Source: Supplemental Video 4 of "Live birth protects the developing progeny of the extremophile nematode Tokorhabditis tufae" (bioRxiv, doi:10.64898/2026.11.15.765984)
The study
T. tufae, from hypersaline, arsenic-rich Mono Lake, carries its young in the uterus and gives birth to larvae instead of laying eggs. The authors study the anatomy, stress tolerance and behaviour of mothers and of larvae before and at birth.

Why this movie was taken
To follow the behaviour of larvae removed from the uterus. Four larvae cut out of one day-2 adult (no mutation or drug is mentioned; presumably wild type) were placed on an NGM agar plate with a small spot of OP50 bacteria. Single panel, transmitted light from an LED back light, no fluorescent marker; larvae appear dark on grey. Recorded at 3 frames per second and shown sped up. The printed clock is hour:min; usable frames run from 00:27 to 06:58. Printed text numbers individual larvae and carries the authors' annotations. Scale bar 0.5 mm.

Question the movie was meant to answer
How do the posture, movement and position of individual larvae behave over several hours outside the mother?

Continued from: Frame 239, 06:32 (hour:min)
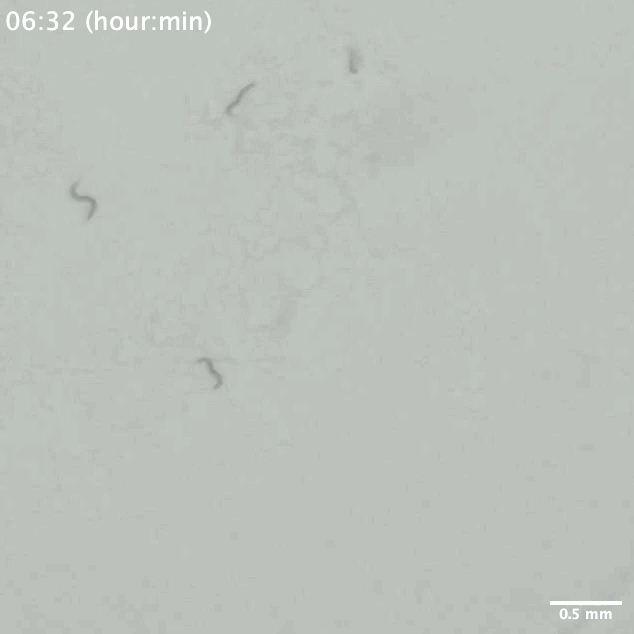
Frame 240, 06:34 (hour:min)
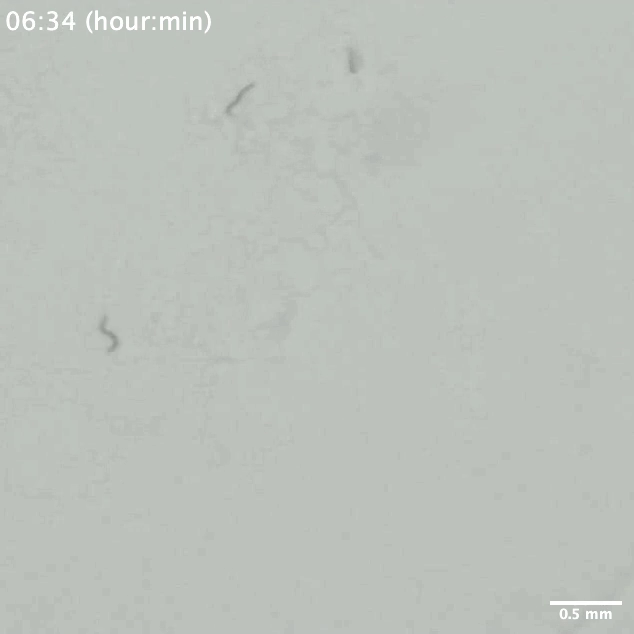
The two active larvae go on crawling while the two paused ones stay put, so activity remains a property of each animal rather than of the group. Only one crawler is still in view, and it carries the alternating bends of a propulsive wave. The other has most likely left over the nearby edge, about 0.6 mm from where the outer crawler lay, a trip needing only about 5 µm/s. The visible animal would then be the inner crawler, after a net move of about 0.75 mm (at least 6 µm/s). Swapped roles would need about 12 µm/s to exit, which these larvae can probably reach, and posture cannot identify them.

Faint new marks beyond the inner crawler's last position, if they are tracks, suggest a longer, curving path. If it is the animal still in view, it is now about 2.4 mm from the probable OP50 instead of 2.2 mm, consistent with undirected roaming. The folded and S-bent larvae keep both posture and place, so their pauses persist.

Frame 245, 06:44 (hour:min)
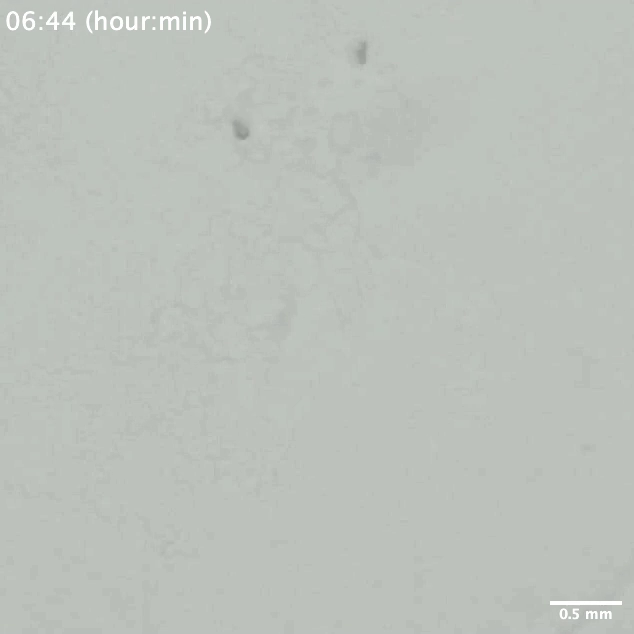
Two different behaviours run here: a crawler leaves after long sweeps, while both paused larvae flex and fold without resuming travel. If one animal is seen throughout, it covers about 1.45 mm by 06:36 (at least 12 µm/s), doubles back about 1.1 mm by 06:38, and is out of view by 06:40, probably over the nearby edge. The wanderer and Larva 4 could instead have traded places, so I would not name it. Either way, speed and a large change of heading fit roaming without a fixed goal.

The S-bent larva keeps its posture until 06:40, bends sharply by 06:42, and by 06:44 is a compact fold about 0.2 mm away. The folded larva opens into a hook at 06:42 and refolds almost in place. Strong one-sided contraction thus recurs without a propulsive wave, supporting folds as a pause posture more than brief turns. Both stirring within two minutes could reflect a shared disturbance, such as vibration, or coincidence.

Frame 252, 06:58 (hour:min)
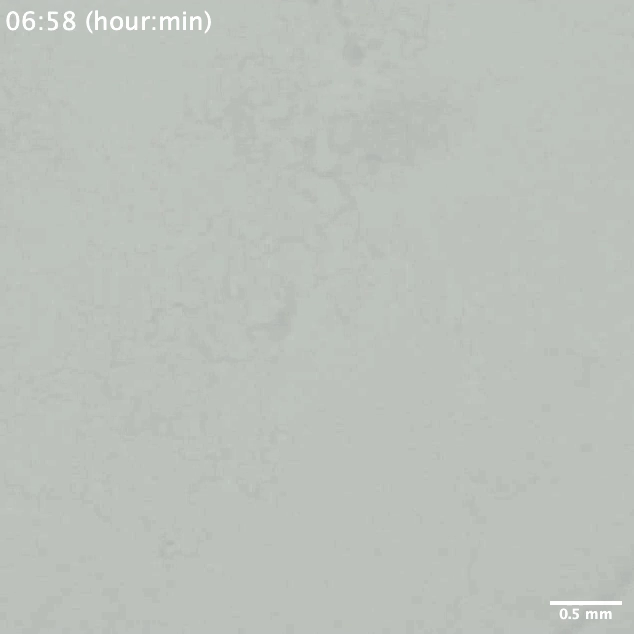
Both paused larvae return to activity and leave view, so even a pause of over an hour is reversible. The formerly S-bent larva unfolds first: it moves about 0.35 mm by 06:46, then about 1.2 mm by 06:48 (near 10 µm/s), reaching the probable OP50 in a propulsive wave. By 06:50 it has already left the food and meets its sibling, probably Larva 3, at the speck, where both bodies are strongly bent and touch or nearly touch. Food again fails to hold it. By 06:52 only one larva is there, and which one stayed cannot be told. It folds around the speck at 06:54 and is gone by 06:56; the edge is about 0.4 mm away, an easy crawl. The faint round mark left behind is probably mostly the speck, which was there before any larva.

The larva at the speck had already straightened and bent at 06:46 to 06:48, before the meeting, so contact did not start its flexing, though it may have hastened departure. The flexing at 06:42 to 06:44, which I read as continued pausing, now looks more like early arousal, at least in the first larva.

No larva remains in view at 06:58. Four siblings released hours apart have dispersed instead of gathering on food, although earlier returns mean these exits need not be final.

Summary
Nematode larvae crawl by sending alternating dorsal and ventral muscle contractions along the body, and neural states such as quiescence can hold that circuit silent. Four siblings cut from one mother lay nearly motionless in a clump for about 20 minutes and then activated one at a time: Larva 1 at 00:27, Larva 2 by about 02:38, Larva 3 at 05:16 and Larva 4 at 06:28. The ones still waiting lay nearly straight or gently bent, with occasional local bends, and kept their place for hours. Larva 1 worked within the clump for about half an hour before it left near 01:03. The last three went from a held posture to crawling within a few minutes. Net speeds were commonly 6 to 13 µm/s, and one wanderer probably reached about 20 µm/s.

Activation did not mean continuous movement. Free larvae alternated between crawling, local looping and long pauses: folded beside the bundle from 03:16 to 03:45, lying straight there from about 05:05 to 05:34, folded again from about 05:44 to 05:56, or staying at a small speck near the food from about 05:36 for over an hour. Both larvae still paused at 06:44 were gone by 06:56, and no larva remained in view at 06:58. Identities after activation are often uncertain.

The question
The movie answers this partly. It clearly shows that each larva stays in place in a low-activity posture, then activates on its own schedule over six hours, takes up alternating bends and disperses. The still clump from 00:00 to 00:21, the crawler leaving at 01:03, the bundled pair separating between 05:14 and 05:16, the lone remaining sibling at 05:44, a far-off crawler beside an empty resting place at 06:30 and the empty field at 06:58 show the sequence. Individual paths are less certain, because larvae leave view, look alike and are recorded only about every two minutes. One brood, with no larvae left in the uterus for comparison, cannot tell quiescence from late maturation or from the end of a moult, when *C. elegans* larvae are also quiescent (PMC4495980), or say what triggers release.

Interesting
1. Movement of a touching sibling did not visibly release the others: not Larva 1's half hour of bending inside the clump, nor an active larva pressing on the pair around 03:55 to 04:03, over an hour before Larva 3 activated. Waiting larvae may have a high arousal threshold, perhaps useful inside a mother. I am fairly sure of the observation, less of the meaning. Graded touch or light stimuli before and after activation, and larvae housed alone, would test it.

2. Activated larvae can pause again, often folded, for half an hour to over an hour and then resume crawling. This could be a second quiescent state, recovery from dissection or a response to the plate, such as being held by liquid at the speck. The pauses are fairly certain, their cause is not. Continuous high-magnification tracking of pharyngeal pumping and arousability, compared with naturally born larvae, would separate these.

3. Larvae reached or skirted the probable OP50 patch (02:56, 05:18 to 05:24, 06:00, 06:48), sometimes returning, but did not settle there. Roaming may outrank feeding early on, OP50 may be a poor food, or these may be dauers, a dispersal stage that this species makes (PMC8363662) and that does not feed in *C. elegans* (PMC3901721). I have low confidence, given few visits. Staging each larva, and paired patches of OP50, native bacteria and no food, would test it.

